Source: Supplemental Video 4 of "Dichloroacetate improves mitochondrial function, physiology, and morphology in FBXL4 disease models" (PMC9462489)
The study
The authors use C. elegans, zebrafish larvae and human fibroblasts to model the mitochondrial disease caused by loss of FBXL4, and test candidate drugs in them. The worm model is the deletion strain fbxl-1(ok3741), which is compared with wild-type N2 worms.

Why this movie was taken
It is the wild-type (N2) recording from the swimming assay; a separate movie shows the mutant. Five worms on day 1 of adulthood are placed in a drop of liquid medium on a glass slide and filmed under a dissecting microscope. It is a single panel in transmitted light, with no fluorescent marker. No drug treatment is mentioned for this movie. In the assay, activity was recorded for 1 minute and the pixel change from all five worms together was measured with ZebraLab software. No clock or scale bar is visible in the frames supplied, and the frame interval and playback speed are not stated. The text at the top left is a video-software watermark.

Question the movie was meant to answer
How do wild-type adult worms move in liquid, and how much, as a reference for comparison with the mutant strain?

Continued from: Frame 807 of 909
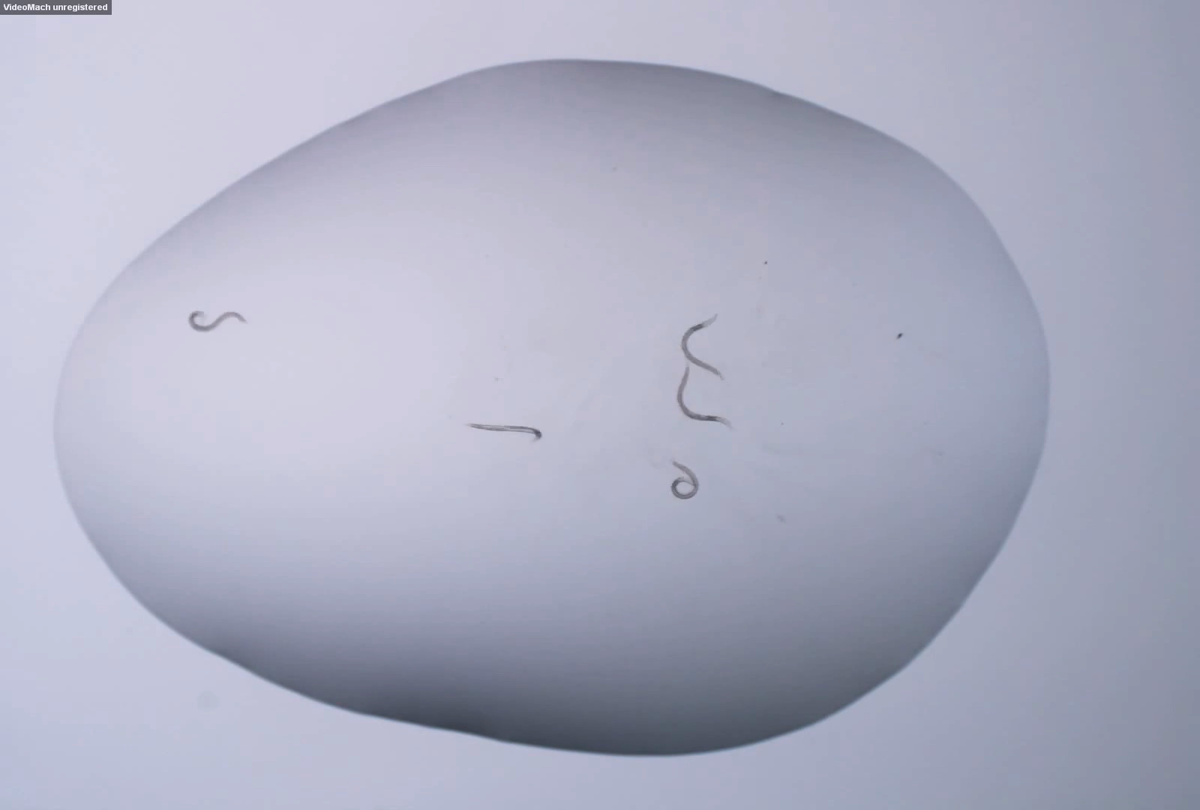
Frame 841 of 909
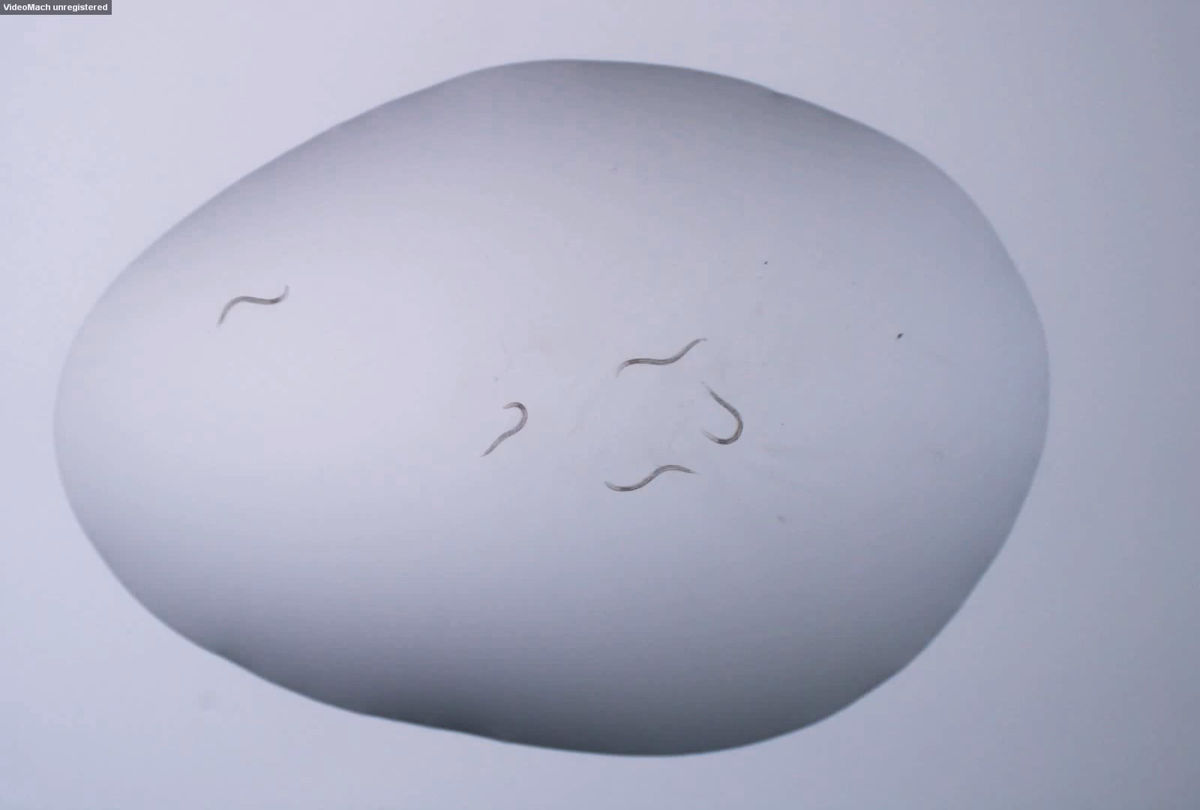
The contraction bias behind omega-like turns appears in several swimmers, and ordinary alternation resumes after each one. The upper worm closes into a ring while its tail end is at its neighbour, then reopens with its axis nearly horizontal instead of steep and keeps reversing its bends. The central worm alternates through S-shapes, coils tightly and reopens as a steep hook. The leftmost coils and briefly stands steep, but soon lies nearly horizontal again, so its coil gave little lasting turn. Prompt reopening points to intact muscle relaxation.

The touching pair separates with different curves. Meanwhile the upper and lowest worms, about a body length or more apart, show similar arches and S-shapes through a little over one beat, then slip until one arches while the other cups. Matching without contact, and its quick loss, weaken my earlier hint of contact-driven synchrony: similar beat rates produce passing matches.

The right-hand worm makes a deep hook, opens into a cup on the opposite side, and hooks again, moving about a third of a body length. It is still alternating, though its hooks are tighter on one side, perhaps a steering bias. None visibly tires.

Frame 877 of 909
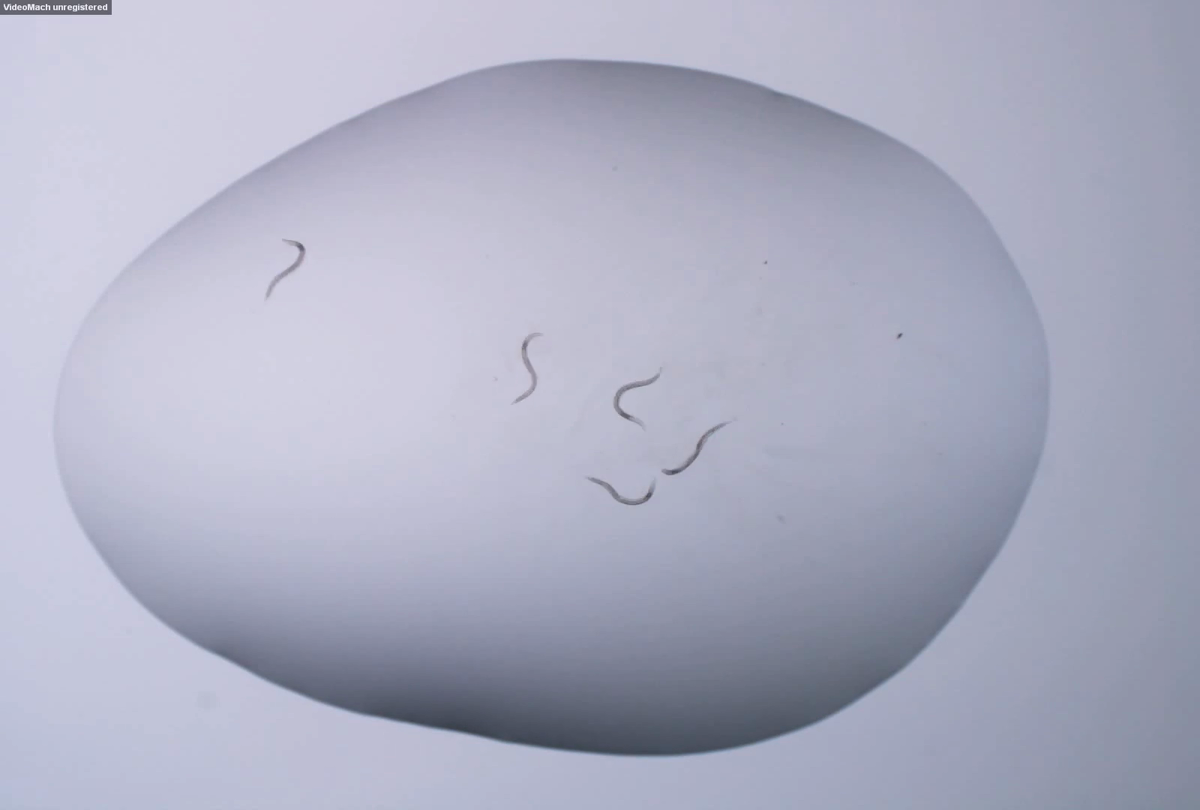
The thrashing circuit keeps all five worms bending and travelling close to the end of the movie, and the central worm offers a clue to its polarity. Its curled end shrinks to a dark tip on a short rod, then reopens as an S, again fitting a partial roll. Over the interval it moves most of a body length with that end leading. If it is swimming forward, the curling end is the head, supporting my earlier guess.

The lowest worm goes from an arch through a rod with a dark tip to a tight coil, then opens into a deep cup the opposite way, so strong contraction and quick release both remain intact. The upper worm swings from nearly horizontal to steep without closing a loop, consistent with biased strokes or a roll. The postures of these two now diverge, so their earlier likeness probably reflected similar beat rates or chance, not coupling.

The leftmost worm reverses its hook while moving about half a body length. No fatigue is visible.

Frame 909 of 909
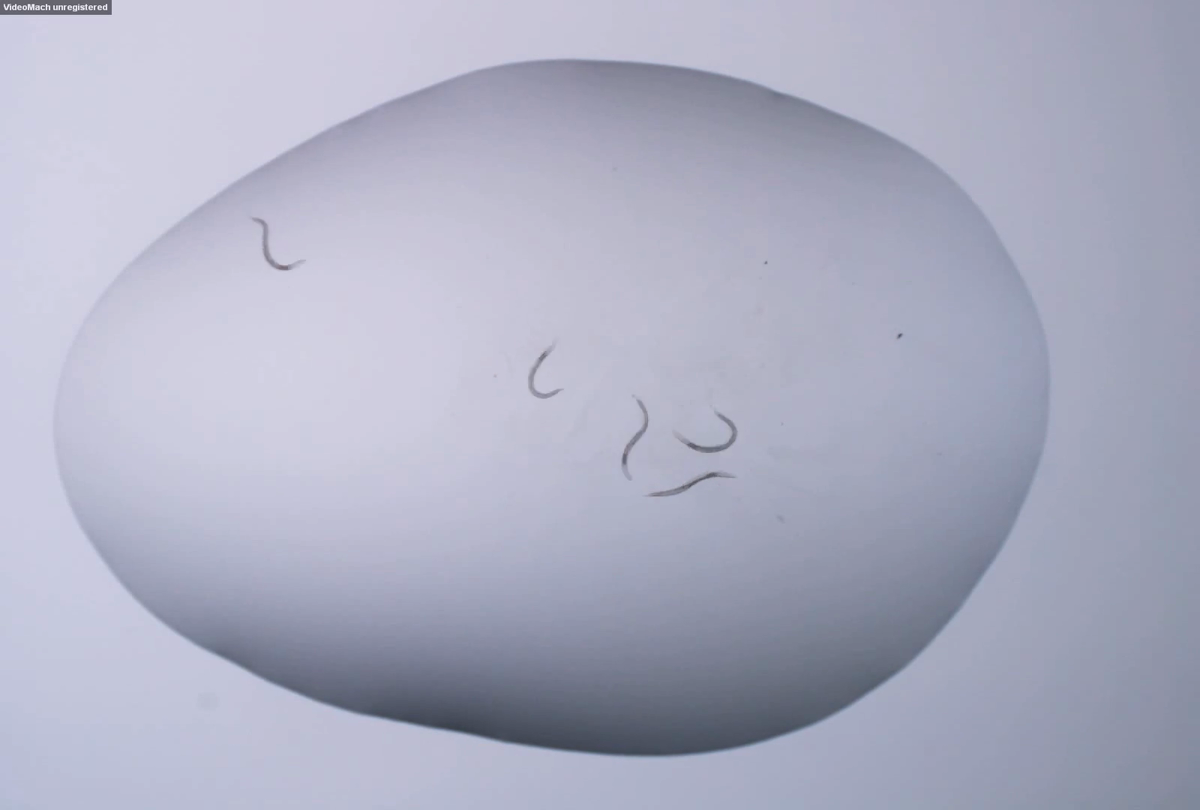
The body-wall circuit is still driving full-strength thrashing as the movie ends. The leftmost worm reverses its hook, closes into a ring for about a beat and promptly reopens as an S on a tilted axis, so strong one-sided contraction and release both persist. The upper and central worms flip their curves on every half-beat; the upper one moves about 0.4 of a body length and the central one only about 0.2.

The lowest worm shows mostly shallow bends, yet travels about two-thirds of a body length, meeting and then leaving the right-hand worm. It often looks straight, at times with a dark tip, so a partial roll probably hides much of its beat. That end leads, as in the central worm earlier, again fitting a head if it swims forward. The right-hand worm is likewise a straight rod with a flickering dark end for about two beats before its deep curves return.

Across the movie, wild-type activity consists of sustained alternating bends at about one beat per seven to eight frames, intermittent coils and modest travel. The change between views is as large at the end as at the start, so there is no sign of fatigue.

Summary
Swimming in C. elegans depends on motor neurons that excite body-wall muscle on one side and relax the other, then swap. Each cycle uses ATP supplied largely by mitochondria, as known from other work. In this movie each bend starts at one end and passes to the other, with a wavelength of about 1.3 body lengths; other work also finds swimming waves longer than the body (PMC4277086).

All five wild-type adults are bent at frame 1 and reverse their curves within about four frames. The bending yields travel in differing directions from the start. Coils that close and reopen within about a beat appear throughout, roughly ten per worm, and many come with a new heading (frames 51–73, 247–260, 613–643, 657–663, 713–727, 749–759). Worms also roll, showing as straight rods with a dark end for one to five beats (for example frames 55–91, 211–225 and 669–691). Pairs touch or cross around frames 165–247, 419–557 and 775–815, and three worms touch or overlap around 535–600, yet all keep bending. At frame 909 they still thrash, with no visible fatigue.

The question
The movie shows both how and roughly how much the worms move. Wild-type adults alternate dorsal and ventral bends continually, one full beat per seven to eight frames. If the 909 frames span the one-minute assay, that is about two beats per second, as expected for wild-type swimmers. They advance about a tenth of a body length per beat, toward the end where the bends begin. Summed pixel change between views stays level, about 2% higher in the last fifth than in the first, so there is no decline.

The same measure in the fbxl-1(ok3741) movie is about a third as large. Those worms start tangled together, which hides part of their motion; scaled to visible worm area, it is still only about 40% of wild type. One movie per strain illustrates the difference but cannot test it, and low movement does not by itself show a mitochondrial cause.

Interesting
1. Worms coil into rings and reopen, often on a new axis (frames 51–73, 247–260, 713–727). These may be omega-like turns made by a surge of one-sided contraction. I am confident of the coils and of the new axes, moderately of the omega-turn label. Identifying the ventral side at high frame rate, then silencing SMD or RIV neurons, would test it.

2. Worms probably roll, turning their beat plane toward the viewer. Straight bodies whose length pulses for several beats (frames 55–91) are hard to explain otherwise, and other work measured a slowly rotating beat plane in a swimming wild-type worm (PMC6040744). Pooled pixel change could then understate muscle work. I am fairly confident of the rolls, but not of the size of the effect. Two-angle filming, or a shallow chamber that limits rolling, would test it.

3. Contact or overlap does not stop the rhythm (frames 165–247, 535–600). Touching worms match curves only at times (frames 787–807), and two worms apart matched for a little over one beat before slipping (frames 819–837), so confidence in coupling or attraction is low. Tracking many pairs against single swimmers would separate these from chance.

